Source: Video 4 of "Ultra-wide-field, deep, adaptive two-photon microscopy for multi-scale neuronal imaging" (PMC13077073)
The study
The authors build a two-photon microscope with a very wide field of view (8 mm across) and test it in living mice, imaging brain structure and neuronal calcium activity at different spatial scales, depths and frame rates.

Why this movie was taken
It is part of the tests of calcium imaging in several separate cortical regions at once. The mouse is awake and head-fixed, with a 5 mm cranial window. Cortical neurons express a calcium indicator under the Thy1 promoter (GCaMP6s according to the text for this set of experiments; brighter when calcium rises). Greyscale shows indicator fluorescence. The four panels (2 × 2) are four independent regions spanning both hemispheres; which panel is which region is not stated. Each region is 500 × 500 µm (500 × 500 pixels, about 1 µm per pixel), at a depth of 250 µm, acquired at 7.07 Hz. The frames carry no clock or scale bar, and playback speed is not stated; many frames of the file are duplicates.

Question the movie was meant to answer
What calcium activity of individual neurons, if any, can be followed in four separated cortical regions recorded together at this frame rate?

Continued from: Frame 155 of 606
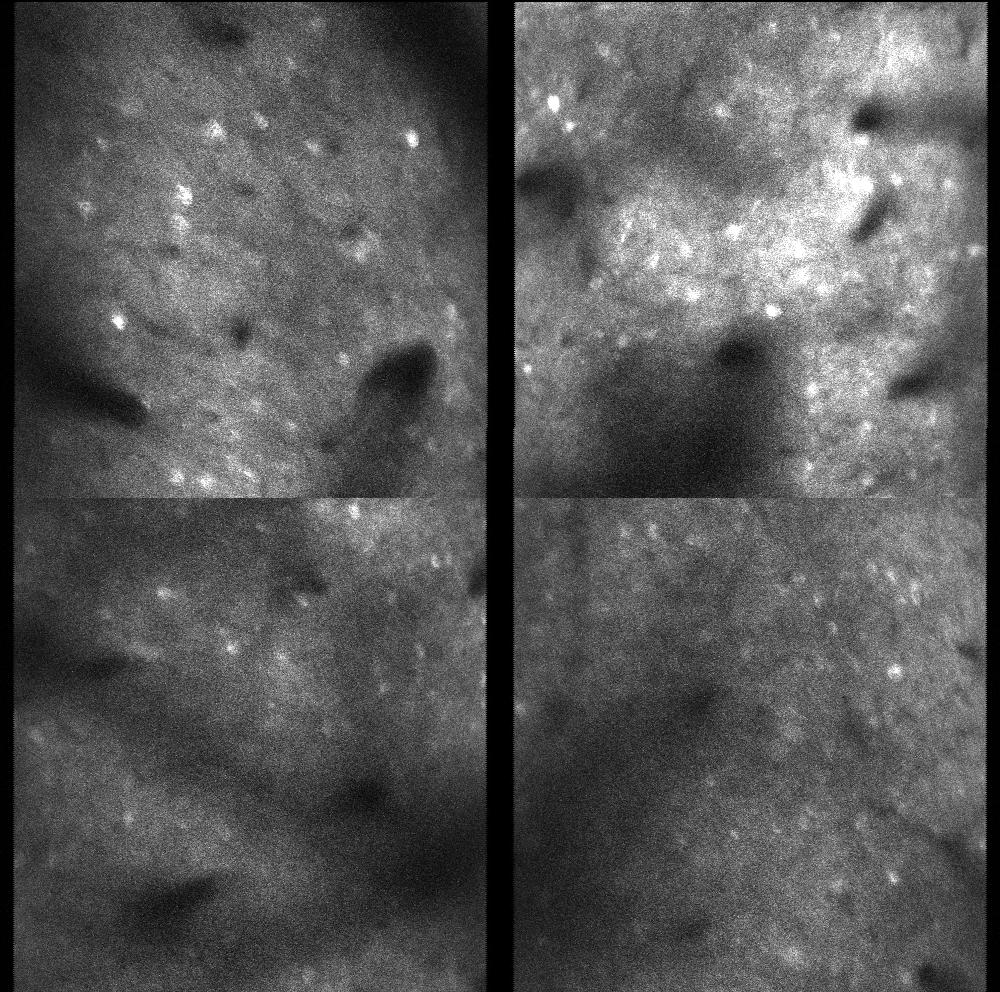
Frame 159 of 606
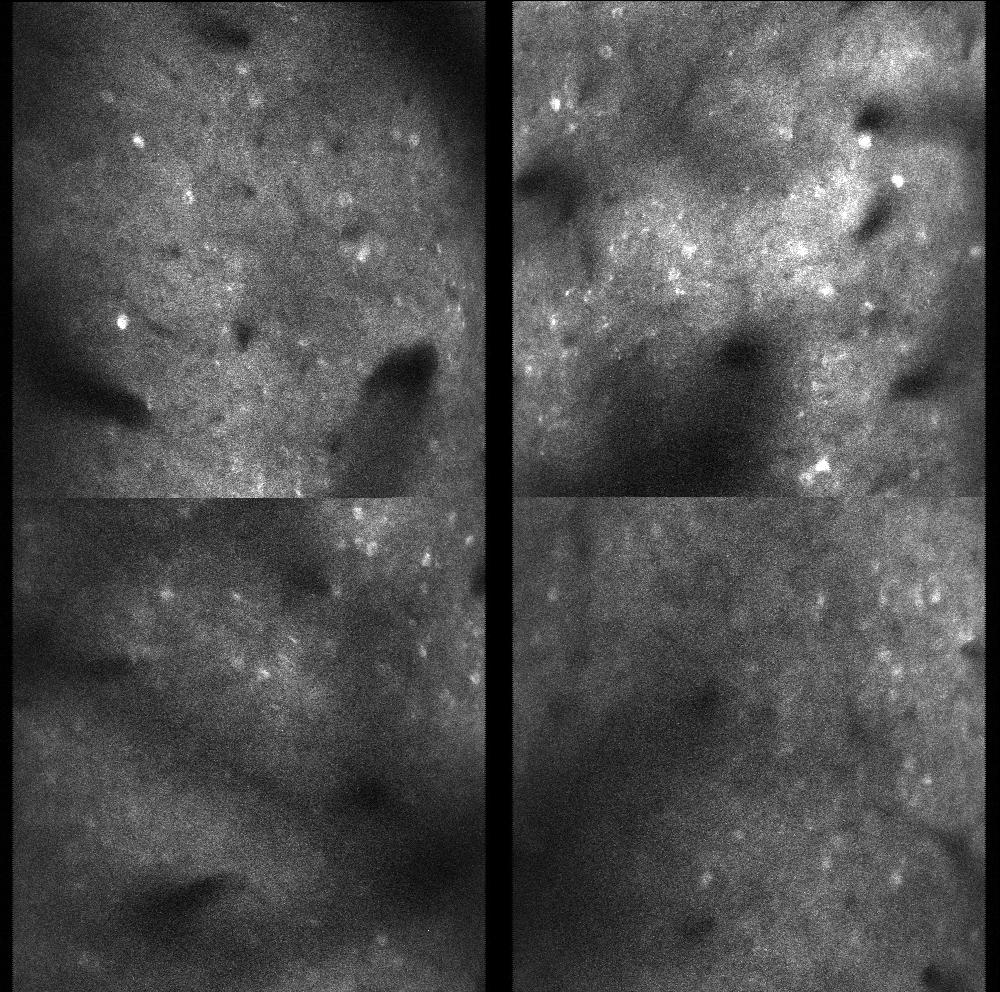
The strong calcium rise in the upper-right region decays, and the other regions ease with it, probably because a common input weakens while calcium is cleared from dendrites and axons. Upper-right neuropil falls from about a third to about 14% above rest, and the other three settle near 10%, so the state has weakened but not ended.

Some upper-right somata keep or gain signal as the neuropil dims. Two beside the vessels brighten and stand out sharply, the bright soma near this region's upper left persists throughout, and a small cluster near its lower edge lights midway and stays lit. As after the first broad episode, local firing can outlast the population signal.

Individual cells elsewhere follow their own courses. In the upper-left, one soma above the left-hand vessel shadow stays bright, another lights late, and a flare at the lower edge is brief. More somata appear near the lower-left region's upper edge and along one side of the lower-right.

Fine puncta reappear in both upper regions as the stretching eases, so the plane has moved partly back. That could add or remove cells, but the neuropil was already dimming before the puncta returned.

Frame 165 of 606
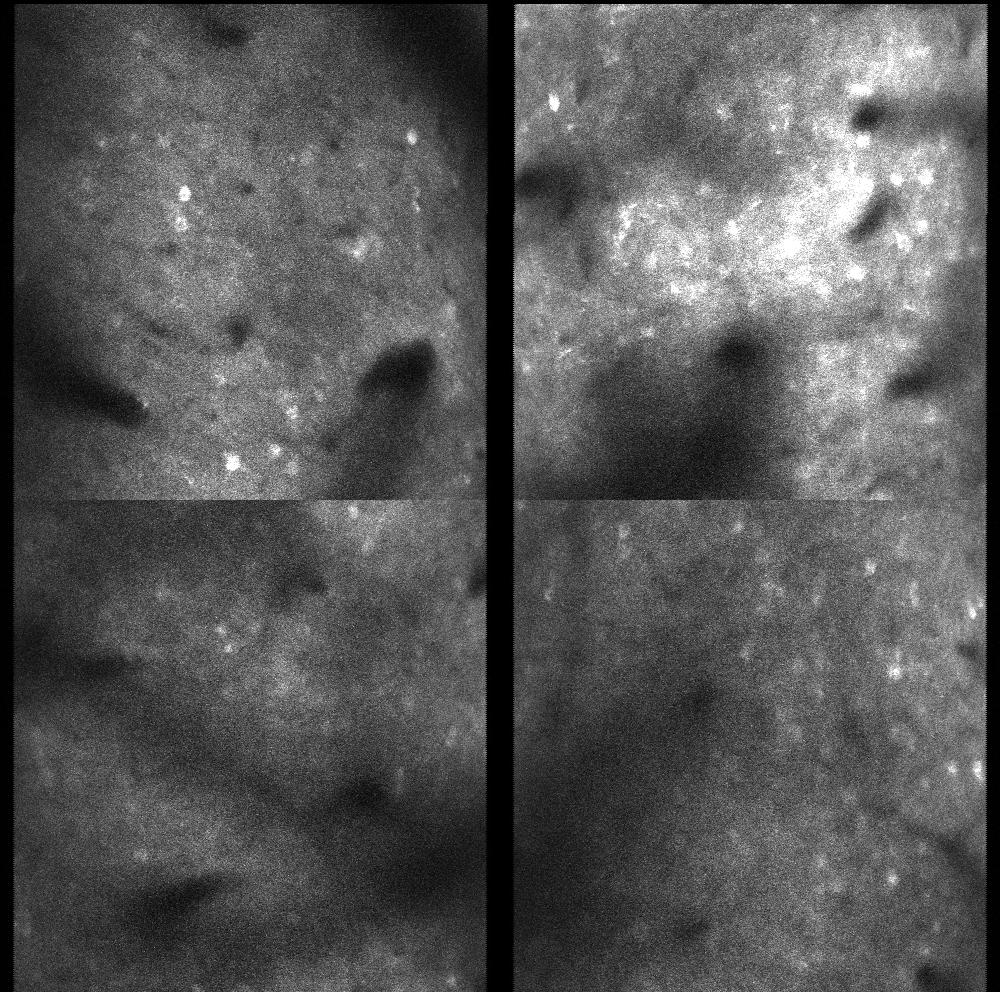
The calcium rise in the upper-right region pauses and then surges again, so the decay in the last note was a lull rather than the end of the episode. The two somata beside the vessels and the lower-edge cluster dim first, while a soma in the bright neuropil lights and another briefly flares at its margin. Neuropil then jumps in one step, and many somata appear together. The two vessel-side cells relight in place, which favours renewed recruitment of the same neurons, probably by another volley of shared input with local excitation. The soma near this region's upper left stays active throughout.

No other region shows a comparable neuropil surge. In the upper-left, two long-active cells vanish as an adjacent pair and lower-edge somata light; one cell near the large vessel shadow, already bright, spans that step. The lower-left quietens, while a few lower-right cells persist. The simultaneous turnover and small field shift suggest movement, so some appearances may reflect a plane change.

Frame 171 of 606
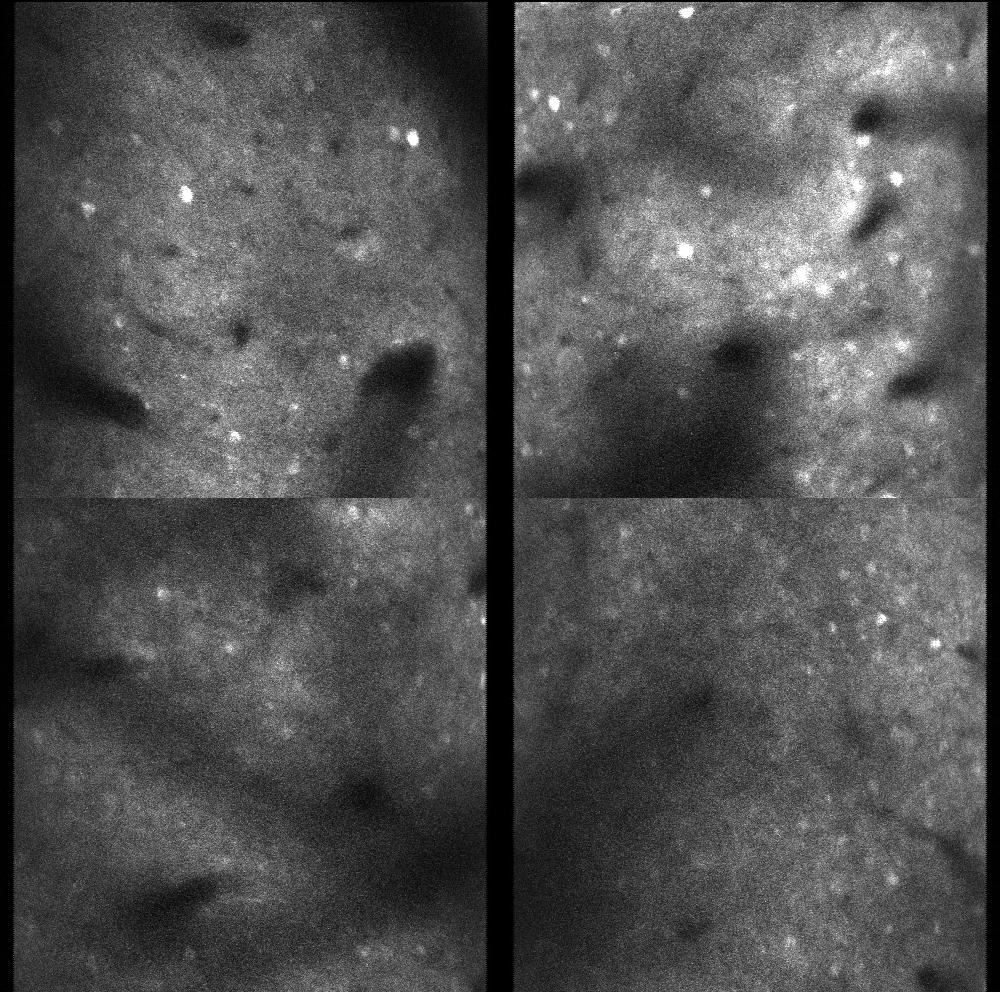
The upper-right region's second surge is now subsiding, probably as input weakens and calcium is cleared from dendrites and axons. Its neuropil dims overall, while several somata within it stand out midway. One of these stays bright to the end as its close neighbours go dark, and of the two vessel-side cells, one persists and the other fades. As after the earlier peaks, single-cell signals outlast the population signal.

The soma near this region's upper left drops out and a neighbour appears instead, then it returns at full brightness. So brief a loss fits a plane shift better than decay and refiring, so some of the rapid turnover between neighbouring cells, here and in earlier notes, is probably movement.

The other regions show no comparable neuropil change. In the upper-left, the adjacent pair separates: both brighten, then only the upper cell persists. In the lower-left, a cluster lights briefly. In the lower-right, two new somata shine near the edge while one lower cell persists but weakens.

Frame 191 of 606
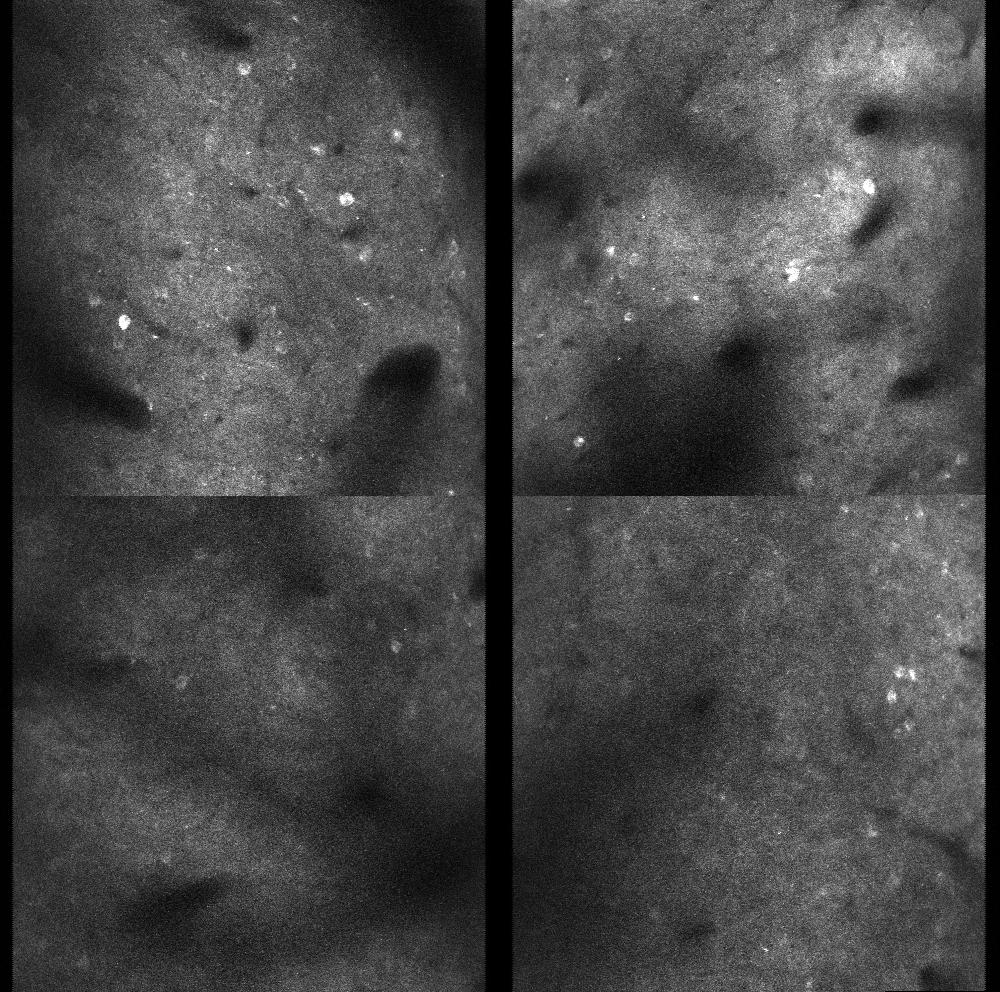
The two upper regions now surge together, and the upper-left region shows its strongest calcium rise. Around frame 175, upper-left neuropil jumps to about a third above rest and over forty sites light in it, while upper-right neuropil rises to about a quarter and brightens most beside the vessel. The lower regions change little in that image. The strong neuropil surges are therefore not confined to one region; input shared by the two upper regions, with local excitation, is a likely cause, and the plane barely changes then.

In the upper-right, a soma cluster by the vessel flares and the bright soma in the mid-region neuropil goes dark. Neuropil in both upper regions then dims over many images, far slower than indicator decay, so input probably fades gradually. The soma near the upper-right region's upper left stays bright until the last step. In the upper-left, the soma above the left-hand vessel shadow lights and stays bright to the end, and a group by the right-hand vessel flares only briefly.

At the last step, upper-right neuropil reaches rest and many long-active cells vanish, with little further change in focus. Puncta have been returning gradually since the start, so ended firing explains these losses better than a sudden refocus. The lower-left fades, while a tight group of lower-right somata stands out.

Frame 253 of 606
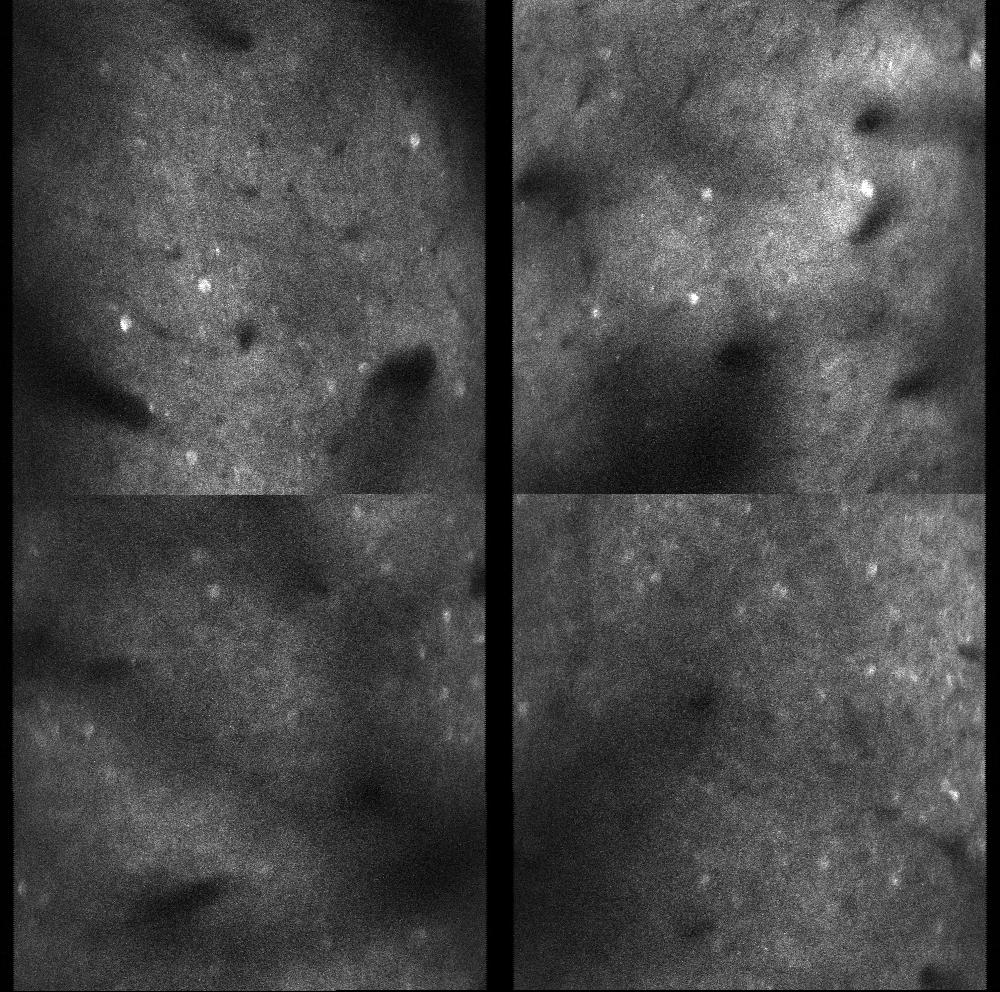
The cortex falls almost silent in all four regions, then neurons fire sparsely for a long stretch before a third broad episode begins. The first drop occurs with the plane nearly stable, so it reflects ended firing and calcium clearance: the soma above the left-hand vessel shadow, bright for many images, goes dark at once, and the tight lower-right group fades.

During the sparse phase, some neurons fire again and again in place. One mid-field soma of the upper-left region flashes many times, and an upper-right soma at the top of the bright neuropil is lit in many images, going dark between them. Their positions and neighbouring puncta do not move, so these are clear repeated transients.

Shortly before the end, around frame 249, many upper-left and lower-right somata brighten together for one image, and lower-left and lower-right neuropil rises slightly, while the tissue is still in place. At the final step, filled somata appear widely, most noticeably in both lower regions, as puncta begin to vanish. Upper-right neuropil has not yet brightened. Recruitment thus begins before the main displacement, probably through shared input, although some cells appearing at the last step may have entered the plane.

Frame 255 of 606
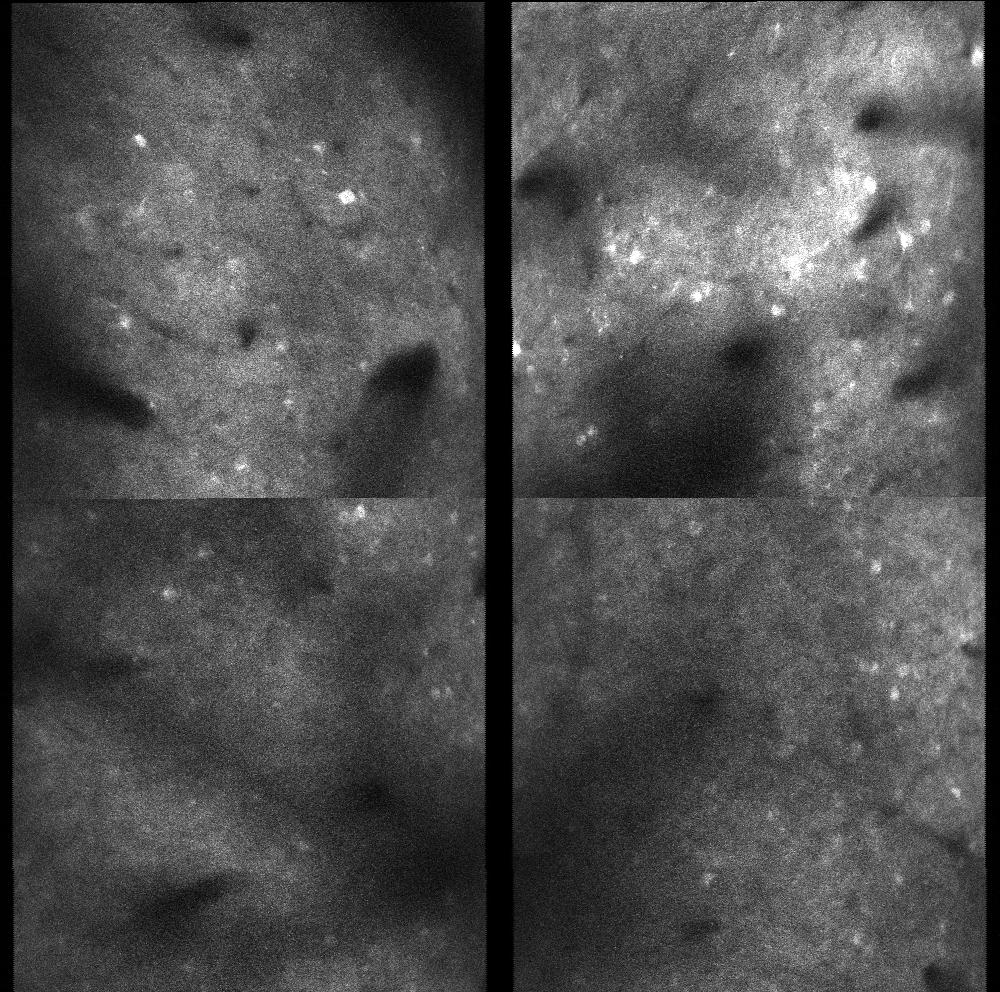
The third episode now reaches all four regions, with the largest calcium rise again in the upper-right. There neuropil jumps from rest to almost a fifth above it within one image, and many somata light within and around it, one with a short process that is probably a dendrite. The soma beside the vessel and another at the neuropil's lower edge stay bright, while the repeatedly firing soma at its top fades into the haze. A volley of shared input, amplified locally, would produce this.

Neuropil in the other regions also stands about a tenth above rest. As in both earlier episodes, the upper-right differs in the size of its rise rather than in having one alone.

In the upper-left, one soma flares strongly as a long-bright one disappears; the lower regions mix persistent and newly lit cells. The field slips by about 3 µm at this step and the fine structure changes, so part of the turnover, and perhaps part of the brightening common to all regions, comes from movement.

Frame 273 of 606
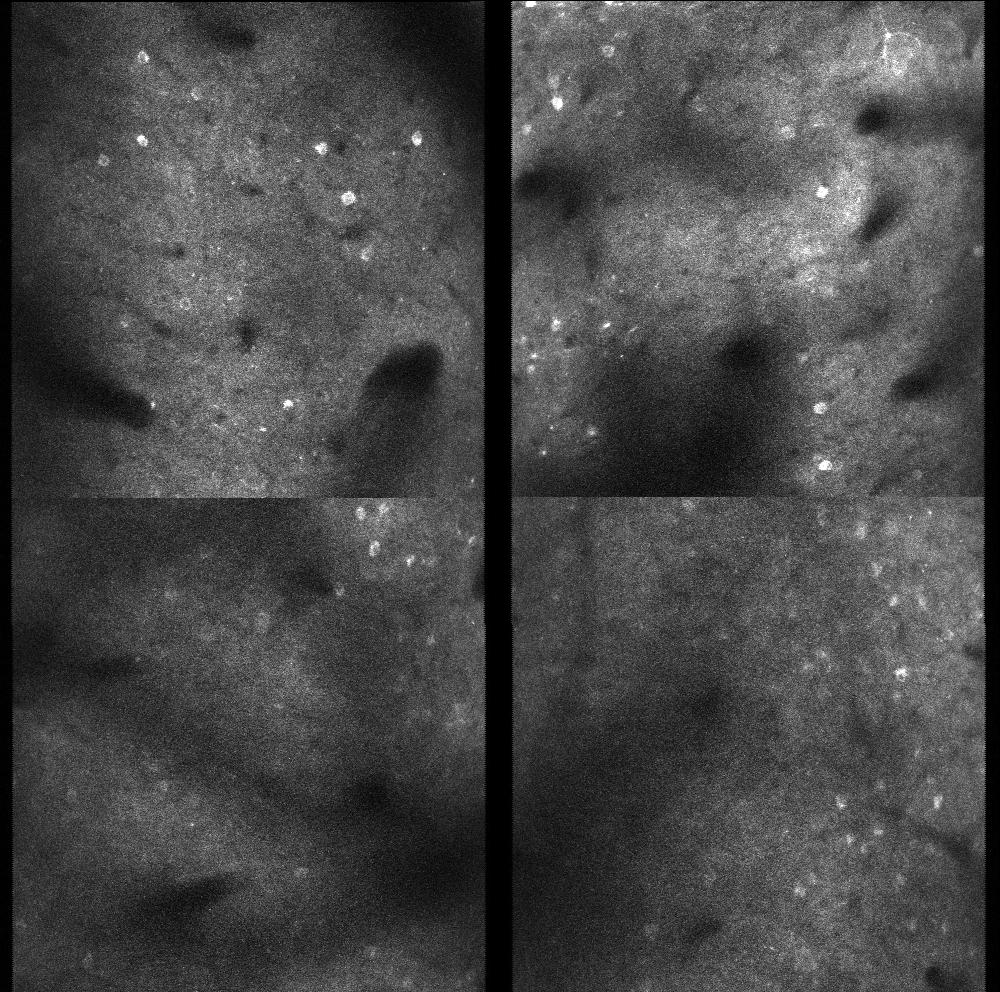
The third calcium rise peaks in the upper-right region near frame 259, at over a fifth above rest, stays about a tenth above rest, then ends at the last step. The lower regions also rise by about a tenth early in this interval and fade sooner, so the common part of the drive is shorter than the upper-right response. Input probably weakens and calcium is then pumped out of the neuropil. Puncta and ringed somata return at the last step, so a plane shift may exaggerate the final drop.

The early dip is largely movement: the field slips by 6 to 10 µm, cells blur, and many somata vanish in all four regions, including two upper-left cells that reappear in place in the next image.

Some neurons outlast the population signal. Beside the vessel, one soma drops out, returns and is lost, while its neighbour lights after the dip and stays bright. A lower cell right of the large vessel shadow also spans the final step, so both have probably stayed active.

In the lower-left, a mid-field soma flashes and a cluster near the upper edge ends bright. One lower-right cell strengthens and persists for several images.

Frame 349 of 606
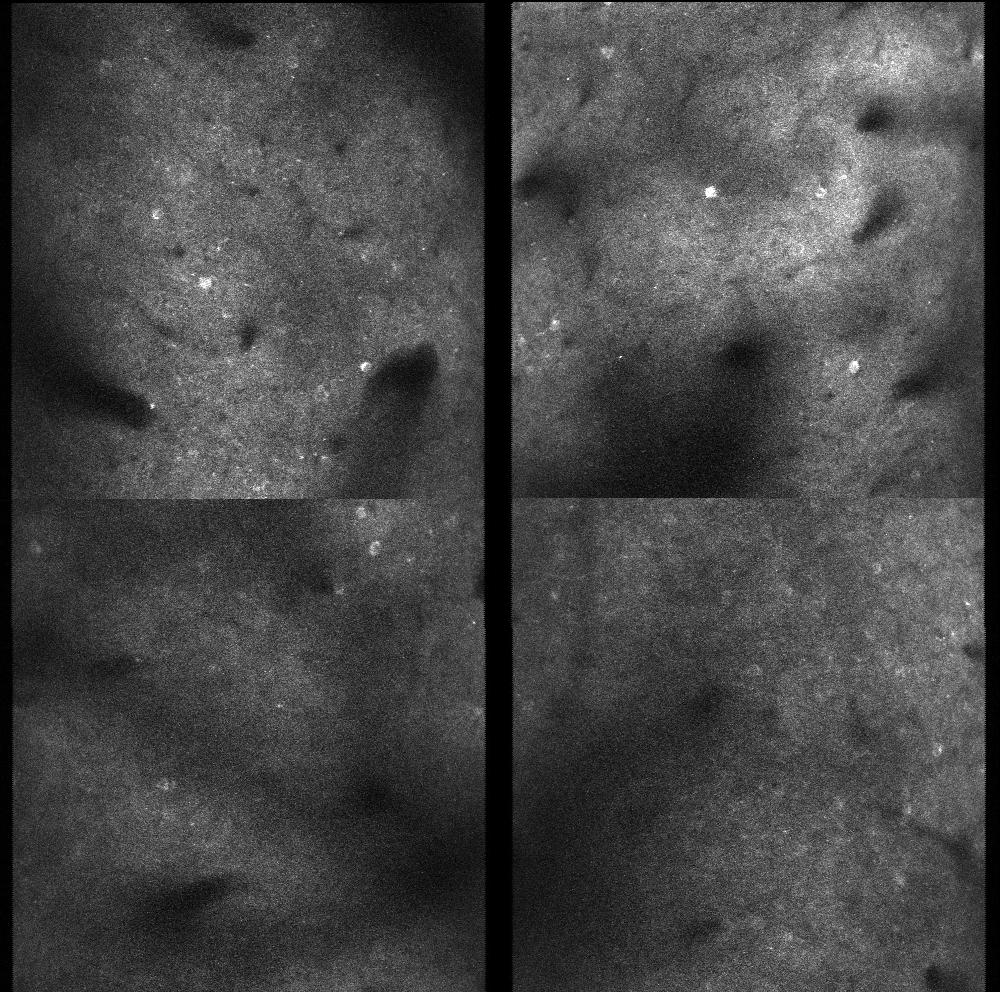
The cortex returns to sparse firing after the third episode, and single neurons again fire in turn. The bright upper-right somata, including the two I thought had stayed active, are gone by the next image, while several upper-left cells remain as rings a little longer. The plane has almost recovered by then, so ended firing and calcium clearance explain the loss better than refocusing. Upper-right neuropil dips about a tenth below rest and recovers only slowly, which might reflect reduced firing, blood absorption or a remaining plane offset.

Sparse firing is broken by two brief group events with the plane stable. Near frame 293, some twenty upper-left somata flash together with fewer in both lower regions; near frame 303, about thirty lower-right sites light at once and its neuropil rises by almost a tenth. Both are over by the next image, so short volleys of input can recruit different regions without displacing the tissue.

In the upper-right, a soma right of the large vessel shadow lights, fades and relights in place, and the soma at the top of the bright neuropil flashes repeatedly. An upper-left mid-field neuron does the same. Two lower-left somata stay visible as rings throughout, suggesting high resting fluorescence or steady firing.

